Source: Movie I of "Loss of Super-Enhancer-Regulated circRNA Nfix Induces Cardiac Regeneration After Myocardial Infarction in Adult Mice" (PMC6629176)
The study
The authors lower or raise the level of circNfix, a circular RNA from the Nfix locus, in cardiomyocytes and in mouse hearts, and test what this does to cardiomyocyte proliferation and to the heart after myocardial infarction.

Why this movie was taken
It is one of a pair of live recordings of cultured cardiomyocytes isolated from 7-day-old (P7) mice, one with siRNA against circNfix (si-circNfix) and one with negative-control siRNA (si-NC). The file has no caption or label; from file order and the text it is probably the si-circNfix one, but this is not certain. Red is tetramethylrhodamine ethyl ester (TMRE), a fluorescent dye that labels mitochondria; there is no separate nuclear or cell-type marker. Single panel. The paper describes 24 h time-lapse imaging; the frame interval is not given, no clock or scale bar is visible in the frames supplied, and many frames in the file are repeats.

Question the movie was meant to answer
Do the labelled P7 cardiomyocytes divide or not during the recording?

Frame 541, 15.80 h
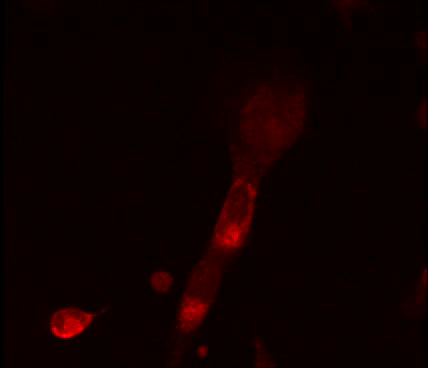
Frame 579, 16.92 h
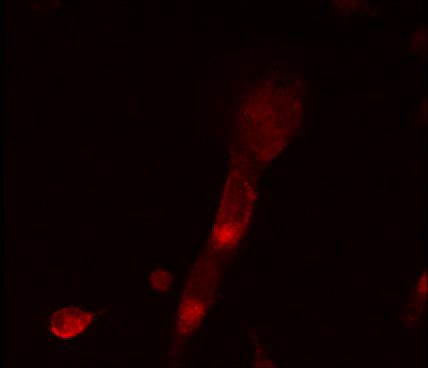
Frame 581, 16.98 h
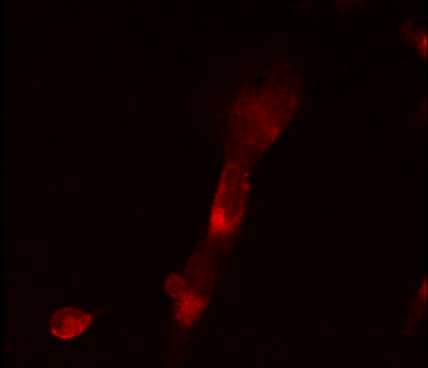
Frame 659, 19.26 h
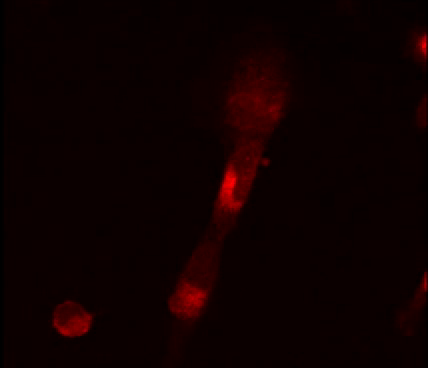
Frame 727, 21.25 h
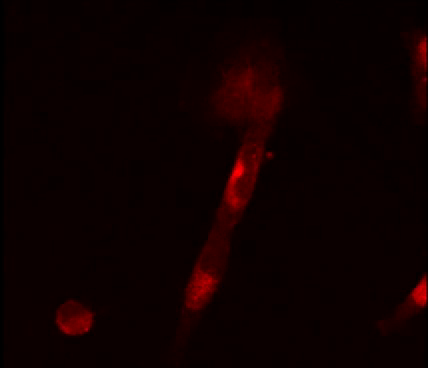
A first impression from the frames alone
Hours-long waist thins to a strand and parts, with no rounding seen and mitochondria still framing nucleus-like ovals. Seen: a shallow waist from about 15 h narrows near 18 h and holds to about 21.3 h. It is thinner at 21.54 h, a strand at 22.62 to 22.65 h and a gap at 22.77 h. The tips then blunt and the gap widens to 24 h. Both halves keep TMRE and a mitochondria-framed dim area. Established: animal cytokinesis normally follows rounding and chromosome segregation, and its furrow closes far faster than this. Inference: either a spread, binucleate or long-bridged cell was pulled apart by its adherent ends, or two touching cells separated. If the first, P7 cardiomyocytes could yield mononucleated cells without a new mitosis during the recording.

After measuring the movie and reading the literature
Heart cells part without a visible mitosis
In the one movie a paper shows as a heart muscle cell dividing, two segments part slowly with no visible mitosis, and whether they were ever one cell cannot be settled because the cell edges were not labelled.

The tests that would decide this case cannot be run: the movie has no membrane, nuclear or midbody label, and there is one event in one cluster.

The observation itself holds. Measured across the tilted axis, the waist is mostly 26-31 px, about 20 px from frame 623, 13.5 px at 777 and zero from 787; raw frame 779 already shows the gap. The body lengthens from 201 to 341 px and never rounds. Its pace is unreliable. The file is about 97 held images with two conflicting stated intervals, and abrupt breaks at 581 and 737 coincide with clear narrowing and with the '21.54 h' step. The final parting is not at a break.

The split is not new. Fig. 2E points an arrow at this waist and calls it cell division. The open matter is what it means.

Against a mitosis during the recording are the lack of rounding, the persistence of mitochondria-framed ovals and the paper's own DAPI image. There the tail nucleus is large and dim and the middle nucleus small and bright, in a cluster of at least four nuclei with unequal cTnT. Sister nuclei should match (established knowledge), though focus can mislead and this is one image judged by eye.

I first took the sharp mitochondrial border near the later waist as a cell border. A control measurement spoke against this: the border step is 30-64 grey levels per 4 px, the step inside the tail 35-49, and the single control cell reaches 64-70. What remains is a dip at the border from frame 511 (0.68-0.74 of plateau; none earlier) and a last strand that runs as a ridge within the tail outline at 777 and largely fades at 779. These fit two overlapping cells but do not prove them.

I therefore hold two touching cells sliding apart at about 45%. Daughters of an earlier division on a long bridge get about 20%: Supplemental Fig. 6A shows Aurora B-positive cells that are spread and not rounded. A torn interphase multinucleate cell gets about 15%, a mitosis in the recording about 10%, and an apparent gap about 10%.

The other movie shows one cell without a split, which does not test separation of neighbours. The paper's group counts are not refuted; the example is weak proof of division. The nearest opened work, PMC4558647, films binucleated cardiomyocytes making new cells after cycle re-entry and rounding. PMC11461051 warns that common markers do not prove division. Membrane dye and H2B from time zero would decide.

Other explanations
1. One connected cell pulled apart, about 35% in all. (a) Daughters of a division before recording, held by a long bridge, about 20%. For: continuous TMRE, thin last strand; in Supplemental Fig. 6A Aurora B-positive si-circNfix cells are spread and unrounded with a red bridge between interphase-looking nuclei, so lack of rounding late in cytokinesis is expected. Against: unlike nuclei; the body is 26-31 px wide at the later waist for most of the recording, not a thin bridge. (b) A bi- or multinucleate interphase cell torn by its ends, about 15%. For: continuous TMRE, elongation, adherent ends, no precursor border before 511. Against: unlike nuclei and unequal cTnT (weak).
2. Mitosis and cytokinesis during the recording, as the paper says, about 10%. For: Ki67, EdU, pH3 and Aurora B rise in the group (Fig. 2A-D, Supplemental Fig. 6A). Against: no rounding, nucleus-like ovals persist, unlike nuclei. It could hide at breaks 581 and 737 or in the saturated first images.
3. Apparent gap only (focus, bleaching, thread without mitochondria), about 10%. For: focus change at 737, dim fringes beside the gap at 779-787. Against: both segments stay bright, gap persists to 821 and is seen in cTnT.

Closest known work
Nearest: PMC4558647 (opened in passages), 10 min time-lapse of P1 mouse cardiomyocytes; binucleated cells re-enter the cycle, round up and divide into new cells. Same: new cells from a binucleate cardiomyocyte, filmed and cTnT-stained. Differs: cell-cycle re-entry and rounding. What would be new here, a split without these, is not shown.
PMC6629176 (source, opened): same event, called division.
PMC6883062 (opened in passages): polyploid/multinucleate cardiomyocytes driven to cytokinesis by beta-catenin; not an interphase split.
PMC11461051 (opened in passages): review; Ki67, pH3 and Aurora B do not prove division, and visualising it remains hard. Gives the general caution.
PMC12136222 (opened in passages): 30 min cardiomyocyte cytokinesis movies with cell-type and nuclear reporters.
PMC7374626, PMC5735089 (search results only): stretchy division of multinucleate Acanthamoeba; cytokinesis modes of Dictyostelium.

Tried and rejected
Sharp border as proof of two cells: withdrawn, equally sharp steps exist inside single segments and the control cell. Row-wise kymograph waist numbers: contaminated by neighbouring parts and the sphere, replaced by a check. Timing from the '6h' panel: no exact match. Bleaching as cause of the gap: both segments stay bright. Splice as cause of the final parting: breaks at 581 and 737 do not coincide with 777>779. Searches for interphase splitting of mammalian cardiomyocytes: no direct match, titles and abstracts only.

